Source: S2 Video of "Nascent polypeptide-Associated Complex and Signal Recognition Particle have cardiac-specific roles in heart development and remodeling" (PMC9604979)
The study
The authors reduce proteins that handle newly made polypeptides at the ribosome, including Nacα (the alpha subunit of the Nascent polypeptide-Associated Complex), in the developing Drosophila heart and test what this does to heart development. During normal metamorphosis the larval aorta and heart are remodelled into the adult heart.

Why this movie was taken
It follows one living pupa, dorsal side up, with Nacα knocked down by RNAi using Hand4.2-GAL4, a driver active in the heart tube, surrounding pericardial cells and wing hearts. Companion movies show a control and a knockdown of the partner subunit, bicaudal. The picture is a single greyscale panel; the signal is tdtK, a red fluorescent protein (tandem Tomato) under a heart-specific enhancer. Images were taken every 2 min for about 80 h at room temperature (about 18–23°C), starting about 6–8 h after puparium formation (APF). The caption mentions APF timestamps, but none is visible in the first and last frames. Development may be slowed by the cool room. No scale is given.

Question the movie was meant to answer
What happens to the labelled heart tube, and to the dorsal midline around it, during pupation when Nacα is knocked down in the heart?

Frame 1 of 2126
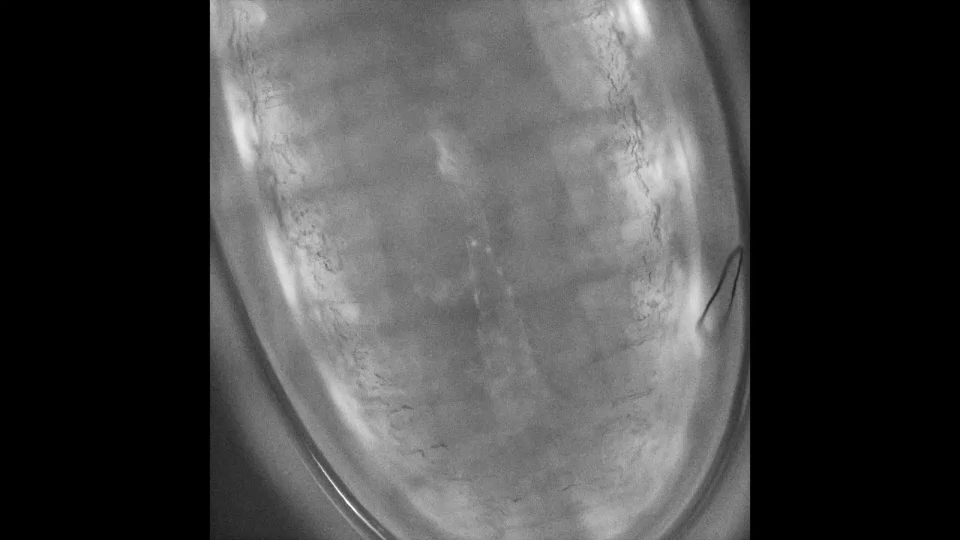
The Drosophila heart is a tube along the dorsal midline, built from two facing rows of cardiomyocytes around a lumen and flanked by pericardial cells, which take up material from the hemolymph. In the larva, the wide posterior heart chamber pumps hemolymph forward through the narrower aorta. In normal metamorphosis, most of the larval heart chamber dies, while the posterior aorta survives and is reprogrammed, without cell division, into the adult heart [PMC8623483]. That rebuilding demands a lot of new protein. Nacα helps handle nascent chains at the ribosome and guide their proper targeting, so depleting it in heart cells tests whether they can survive and remodel without it.

At about 6–8 h APF the tube is still present. tdtK marks two faint, broken lines along the midline, probably the opposite walls of the larval heart, spreading apart toward the tapered, probably posterior, end. A brighter patch farther forward lies in line with them; a companion control pupa has the same patch, joined to its heart walls by a thin line, so it is probably part of the aorta. The walls are fainter and more broken than in that control, but the pupal case and opaque larval tissue blur both, so this alone does not prove a defect. Broad flank brightness is probably autofluorescence. One still frame cannot show whether the heart is beating.

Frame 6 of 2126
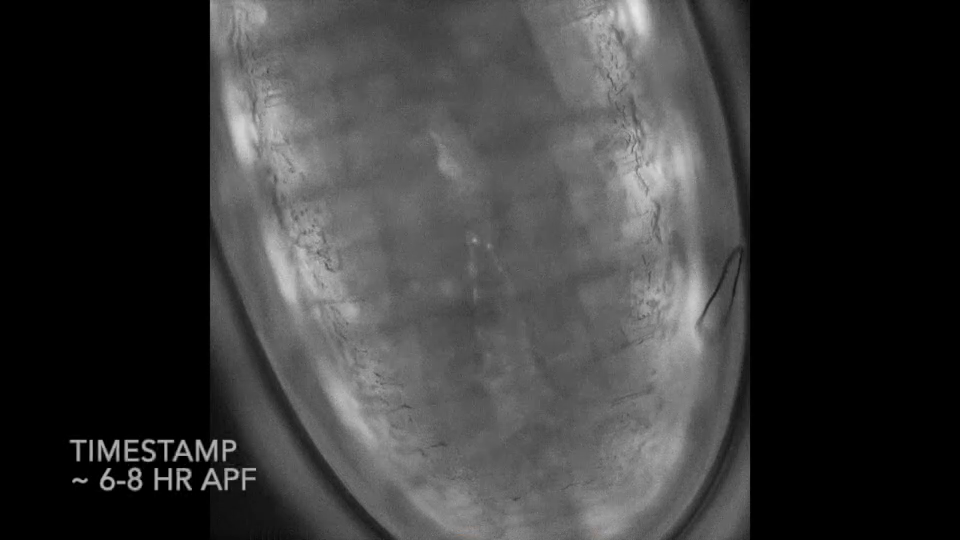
The heart tube has not visibly remodelled over these roughly 10 minutes, and the movie's own label now confirms about 6-8 h APF. The tdtK-marked walls still run as two faint lines that diverge toward the probable posterior end, the paired bright points near their front remain, and the patch farther forward, probably aorta, is still there. The cardiomyocytes are therefore still holding a larval-type layout despite Nacα RNAi.

That persistence is expected whether or not the cells are already compromised. Hand4.2-GAL4 is known to be active from embryonic stages, but existing heart proteins can outlast the knockdown, and the heaviest rebuilding still lies ahead. The whole field dims by about a fifth, including outside the animal, yet the walls stand out from their surroundings at least as clearly as before, so there is no sign of reporter or cell loss so far. Small shifts of the wall could reflect beating, which sampling every 2 min cannot resolve.

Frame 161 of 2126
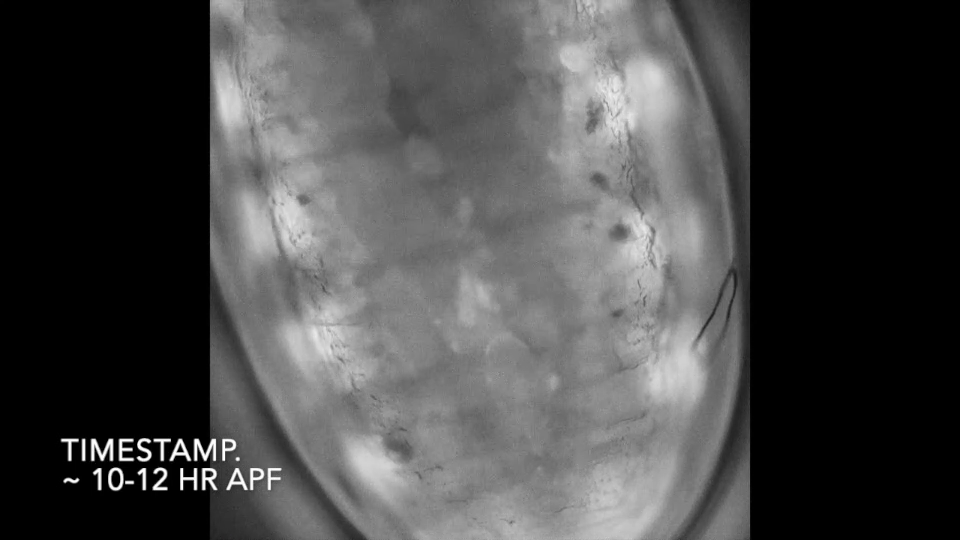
The larval heart loses its tdtK-marked structure early in this interval, hours before the pupa moves. Within about 25 min of the start the paired walls break up and only a single broken row of bright points remains between them; the forward patch, probably aorta, thins and is gone after little more than an hour, all around the 6–8 h label. A few bright points stay sharp near the midline for about three hours more, then merge into a broader patch of unclear origin. In the companion control the walls and aorta stay continuous throughout the same stage. Since the aorta should survive to build the adult heart, its disappearance looks premature and fits failing Nacα-depleted cardiomyocytes. The points staying in focus argue against a simple change in depth, but reporter shutdown would look similar and cell death itself is not shown.

Only in the last hour, with the label at about 10–12 h APF, do irregular pale masses, perhaps displaced fat body, appear along the midline and dark, unidentified spots along both flanks. The pupa is probably nearing the prepupal-to-pupal transition, when the larval body pulls away from its case. This comes too late to explain the lost walls. The movie's anterior label confirms that the tapered end is posterior.

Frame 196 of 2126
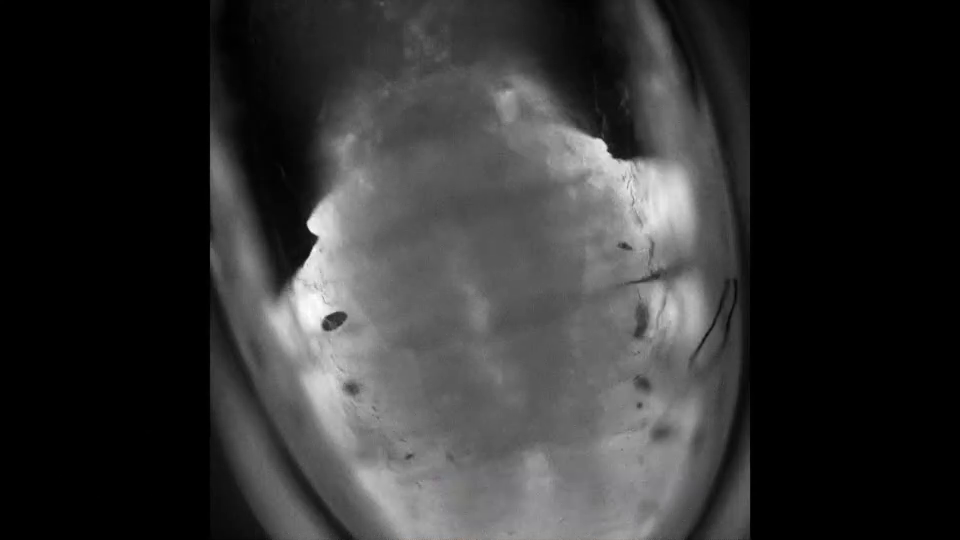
The pupa is now probably going through pupal ecdysis: gas moves around the body within the case while abdominal muscle contractions push the animal backward and evert the head. Over about 70 min, dark, sharp-edged spaces first open around the posterior body within about 12 min, then shift between the flanks. They next clear from the posterior end and collect beside the anterior body. This sequence fits the posterior-to-anterior gas displacement known from normal pupae, although the head itself is out of view. The flank spots I left unidentified now look like small gas pockets, since similar spots change size and shape within minutes.

A rounded tissue edge now lies across the anterior part of the view, perhaps the front of the abdomen after it moved backward. Heart-targeted Nacα RNAi has therefore not prevented these body-wide movements. A faint, broken midline streak persists in the abdomen, but it could be tdtK-marked heart or overlying fat body; paired walls remain unresolved, so heart loss is still unproven.

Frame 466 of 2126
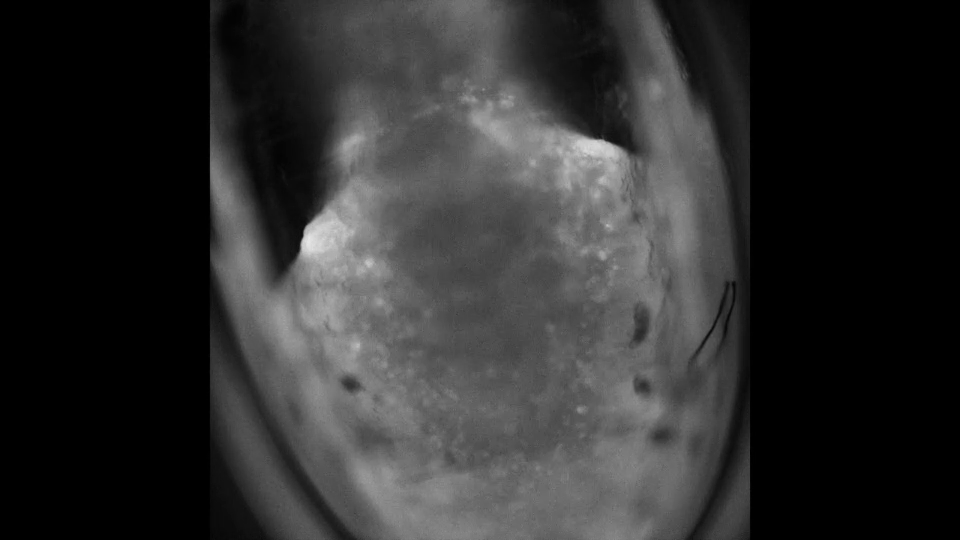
The pupa has finished its large ecdysis movements and is now reorganising internally. Over about 9 h (labels pass 14-16 and 18-20 h APF; now roughly 21-23 h), the abdomen holds its position while the smooth pale tissue of its anterior flanks breaks into grains and small bright bodies stand out in it. They become distinct around 18-20 h, then extend posteriorly until they border a darker midline. The flank sheets are probably larval fat body coming apart, but most bright bodies are only about a thirty-fifth of the abdomen's width. Free pupal fat body cells are giant and hemocytes small [PMC6113741], so hemocytes or cell fragments are likelier. The control develops similar bodies at this stage, so this is ordinary metamorphosis rather than an effect of Nacα knockdown.

The earlier midline streak fades within about 45 min, and two spots flanking the midline replace it for about an hour and a half, then go. Neither leaves a traceable pair of tdtK-marked walls. The control's walls also become hard to trace after ecdysis, except near its posterior end, so absence here says less than the earlier breakup did.

Several flank spots stay fixed throughout, so these may be trapped bubbles or marks on the case rather than mobile gas as I suggested.

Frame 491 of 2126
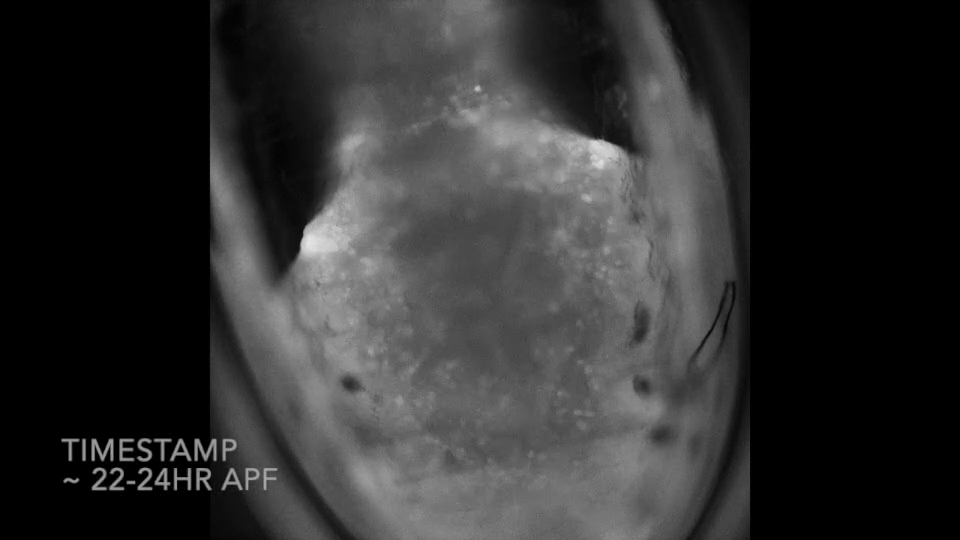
The small bright bodies, probably hemocytes or cell fragments, keep redistributing within the abdomen. Over about 50 min their pattern along both flanks reshuffles from one view to the next while the dark flank spots and abdominal outline stay put. This supports my reading that many are free rather than held in sheets. Hemolymph flow or small body-wall contractions could carry them, and ecdysone is known to make hemocytes motile at metamorphosis [PMC3863427], but single cells cannot be followed at this spacing. Faint, blurred bodies also mottle the dark midline, perhaps at greater depth, without clearly filling it.

No paired tdtK-marked walls reappear along this midline, and the bright points at the abdomen's anterior edge shift without forming a tube. The label now reads about 22-24 h APF. The control also shows no clear walls over most of the abdomen at this stage, because its tdtK signal falls as remodelling begins. The absence therefore fits the early loss seen here but does not add to it.

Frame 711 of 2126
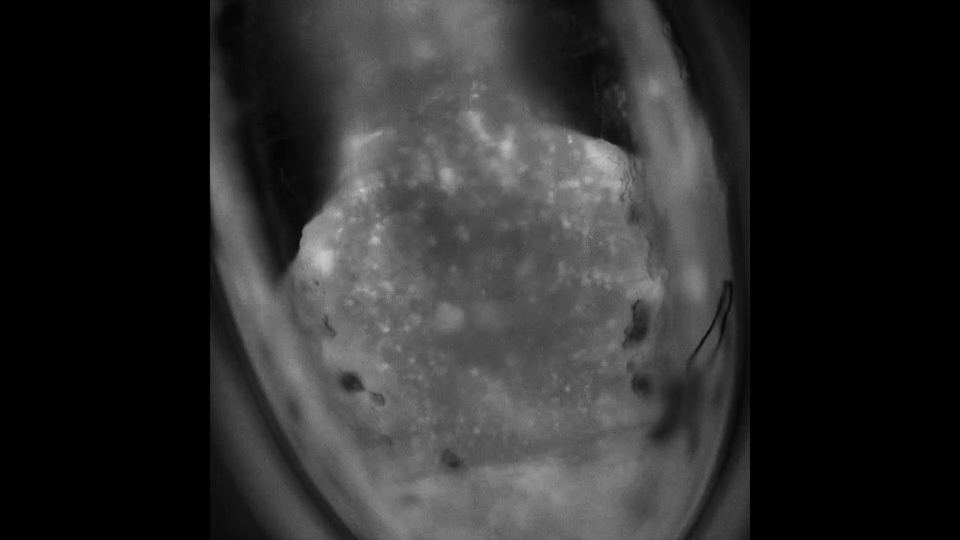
The small bright bodies, probably hemocytes or cell fragments, are now spreading from the flanks across the dorsal midline. Over about 7 h (label passes 26-30 h APF), they first crowd the anterior flanks, then increasingly mottle the dark central zone. By now its front part is dotted with discrete bodies, including one large pale body near the midline, while a darker area remains behind. Free cells carried by hemolymph or moving actively would produce this. Bodies also appear across the control's midline at this stage, so their crossing does not by itself mean that a heart is missing; they can pass above or below it.

Near the front of the abdomen, a diffuse bright patch forms within the first 2-3 h, then breaks into short streaks and clumps. Its changing shape suggests clustered cells more than a tube, although tdtK-positive heart remnants are possible. No paired walls appear, but the control lacks clear walls here too, so this interval cannot separate heart loss from the normal drop in reporter during remodelling.

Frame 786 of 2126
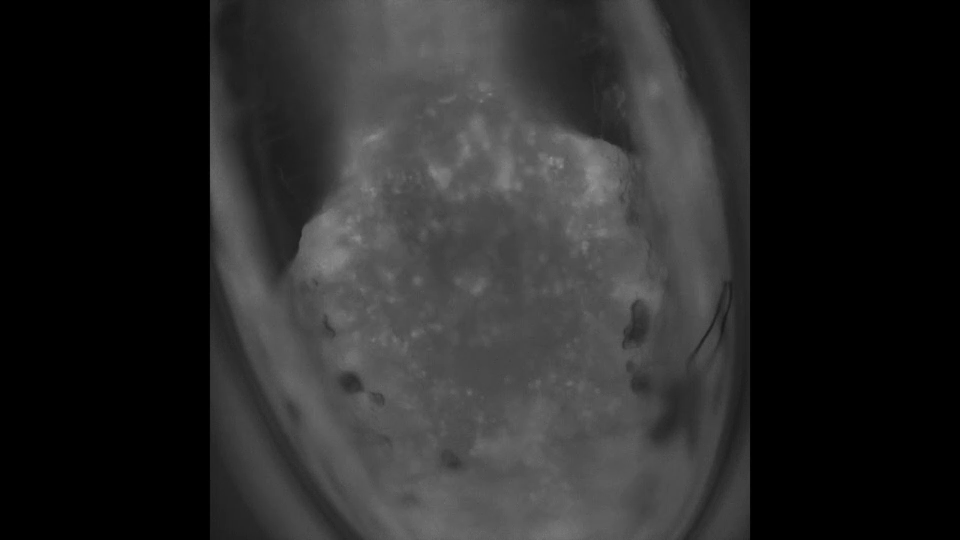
The small bright bodies, probably hemocytes or cell fragments, keep circulating through the abdomen with no sign of a heart tube forming among them. Over about 2.5 h (label about 34-36 h APF), their pattern across the midline changes from view to view, and the large pale body I noted there cannot be followed. The centre stays darker but dotted, so it is accessible to these bodies at some depth. Hemolymph pushed by body-wall contractions could move them even without a beating heart.

At the front of the abdomen, clumps regroup repeatedly, now as short streaks on either side of the midline. They resemble paired walls only briefly and do not extend backward, so mobile clusters are likelier than regrowing cardiomyocytes. A transverse boundary in the posterior abdomen fades, while a pale patch there shifts and disperses, probably as internal tissue moves.

Everything dims together, so the lower brightness says nothing about tdtK. The control still has no paired walls at this stage, but a hazy bright band already runs forward along its midline from the posterior end. No such band is visible here. The same haze appears in the knockdown of bicaudal, so it may not be heart, and its absence is only weak support for heart loss.

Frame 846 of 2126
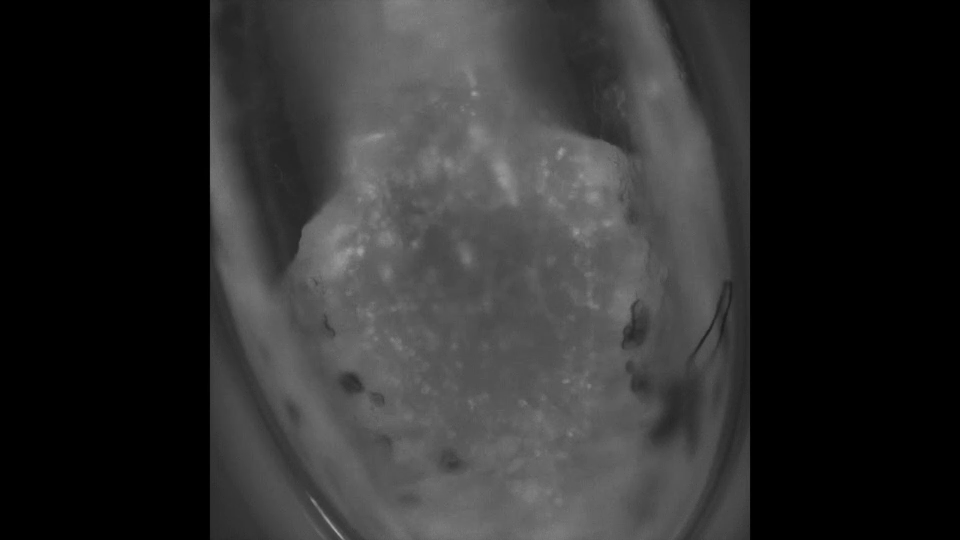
A compact piece of tissue at the front of the abdomen is becoming an elongated streak, but no heart tube is forming behind it. Over about 2 h, two diffuse clumps first flank the midline; the one on one side then loses definition, while its partner stays in place and sharpens into a short oblique rod. By the end, small bright points and a thin streak lie roughly in line ahead of it, toward the thorax.

This persistence corrects my earlier view that these clumps were simply mobile clusters: at least one is held in place. It could be a tdtK-positive remnant of the anterior heart or aorta, but packed fat body or another tissue moving into focus would look similar.

The rod ends at the darker central zone, where scattered small bodies still shift and one pale body sharpens. No paired walls continue through this zone, so any tdtK-positive tissue visible now is limited to the front. A normal pupa would not be expected to show walls through the mid-abdomen yet either, as the control does not.

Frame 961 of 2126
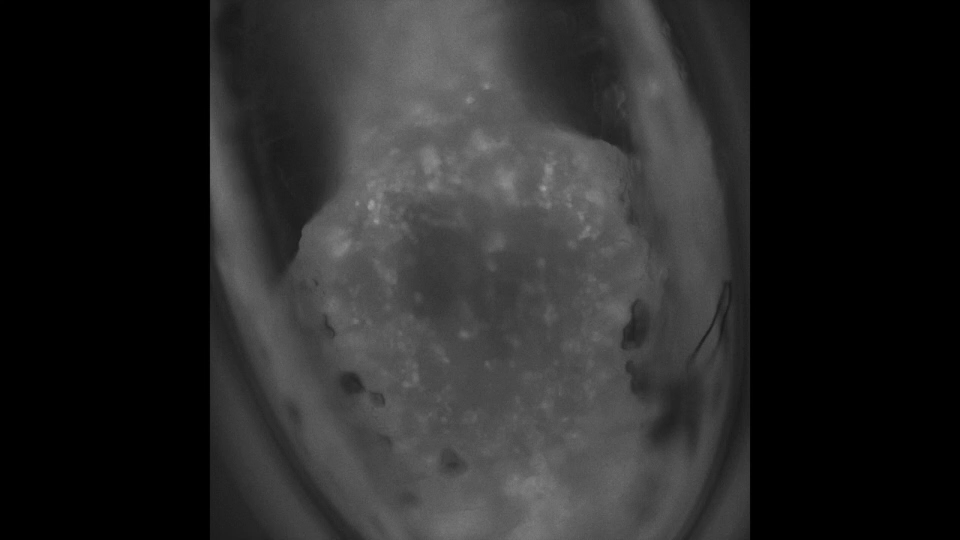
The front of the abdomen still contains shifting cells rather than a growing heart. Over almost 4 h (the label passes 38-40 h APF early on), the oblique rod blurs within about 40 min. Compact patches then reappear near the same place before giving way to several broad, pale bodies. The streak toward the thorax also breaks up into a few points. This weakens my reading of the rod as a fixed tdtK-positive remnant; chance alignment of loose cells now fits better.

One pale body near the midline behaves differently: it drifts only slightly for over 3 h while its neighbours reshuffle, then blurs. It may be lodged against tissue or attached, but no walls extend from it, so its identity is open.

Smaller bodies increasingly dot the rear of the dark central zone, while its front stays darker, most of all on one side of the midline. Mixing across the midline continues in the control as well, so it neither supports nor weakens heart loss; the control's hazy midline band, however, still has no visible counterpart here.

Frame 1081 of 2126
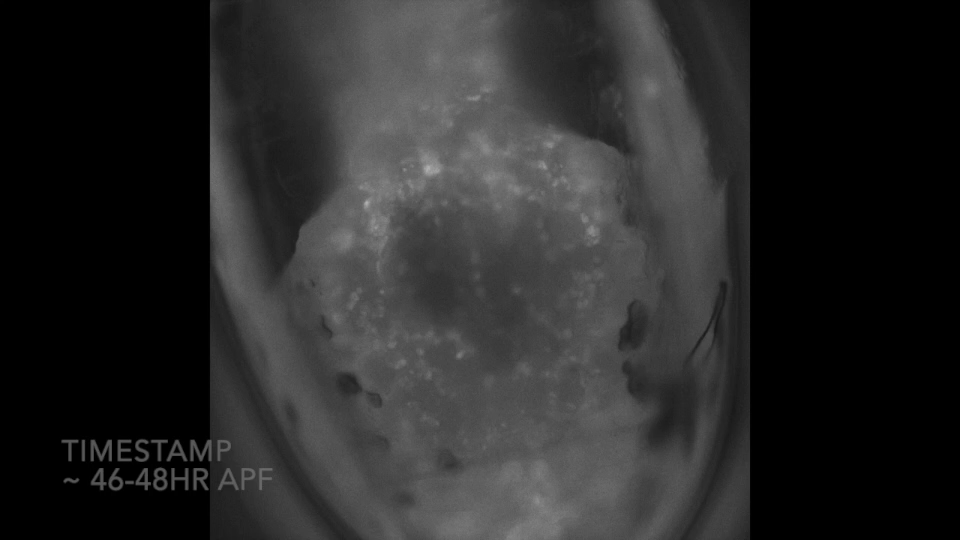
The small bright bodies, probably hemocytes or cell fragments, continue to redistribute, but a short beaded row now lies near the midline where the heart should be. Over about 4 h (label 42-44 to 46-48 h APF), they keep regrouping along the abdomen's anterior rim and flanks. The pale body I thought might be lodged near the midline is no longer recognisable.

The row becomes noticeable in the last 80 min or so and remains in about the same place while nearby bodies reshuffle. It is single, short and discontinuous, unlike paired heart walls. Loose cells could be lined up against a midline strand of tissue, or a few tdtK-positive heart remnants could persist; brightness alone cannot separate these.

The dark centre is resolving into a distinct oval on one side of the midline and a narrower dark zone behind the row, both only sparsely dotted, so these bodies are not steadily filling the midline as my earlier notes might suggest. There is no continuous tube, but the control does not show paired walls yet either. Heart loss remains favoured mainly because the larval walls broke up so early.

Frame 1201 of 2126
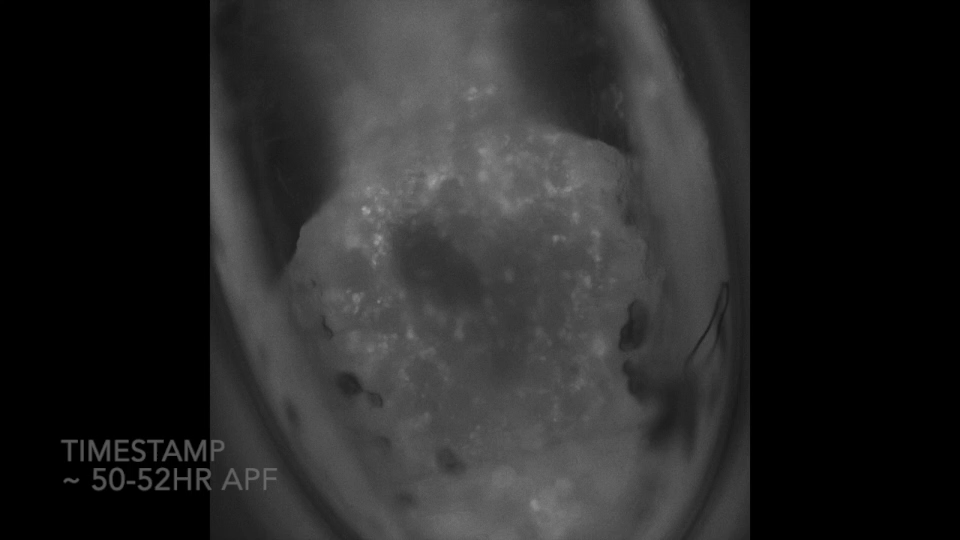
The small bright bodies are still moving through the abdomen, and the beaded midline row does not grow into a heart tube. Over about 4 h (label 46-48 to 50-52 h APF), the row smooths into a thin single streak that holds its place for more than 2 h, then fades into scattered dots. Early on, a finer strand runs from its rear end toward one flank. This looks more like bodies gathered along a thin strand, such as a trachea or Malpighian tubule, or like a strand passing through focus, than two facing rows of cardiomyocytes; a tdtK-positive remnant is not excluded.

The dark centre grows more lopsided: the oval to one side of the midline gains a clearer edge, while the other side grows paler and more dotted. The oval may be the gut with its remains of larval midgut, the "yellow body" of normal pupae, absorbing light from below. The control has dark patches on both sides of the midline here, so this identity is uncertain.

On the flanks and anterior rim, small bodies increasingly outline dim, rounded patches. Those patches are probably the giant larval fat body cells, which fits the bright bodies being hemocytes or debris. Heart loss remains favoured, not proven.

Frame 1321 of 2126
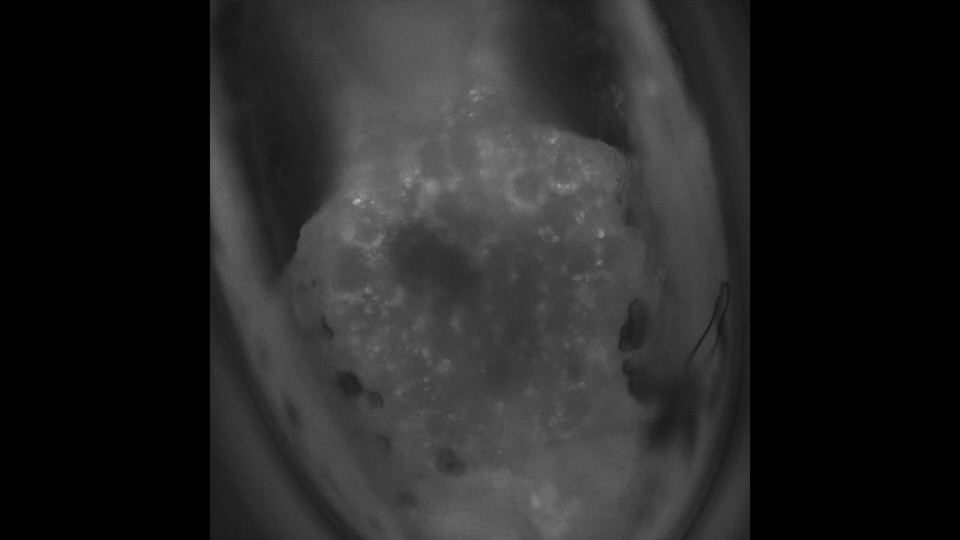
The small bright bodies are settling into a pattern around larger dim, rounded units, and still no heart tube appears among them. Over about 4 h (now roughly 54-56 h APF by extrapolation), clusters along the anterior rim shift from loose groups to arcs, and a nearly complete ring surrounds one dim patch by the end. The bright bodies are only about a third as wide as the unit they ring. The dim units are therefore probably the larval fat body cells, while the bright bodies are smaller cells, such as hemocytes, or debris lodged between them. tdtK-positive heart fragments cannot be excluded, but the control contains similar bodies, so they need not come from a dying heart.

The dark oval beside the midline keeps its place while its neighbours rearrange, then broadens and loses its sharp edge late on. A large internal organ such as the gut, moving slightly or being partly covered, would fit.

A small group toward the thorax briefly lines up as a streak, then clumps again at the same site, so it may be held by tissue, but it never extends into paired walls. Heart loss remains favoured.

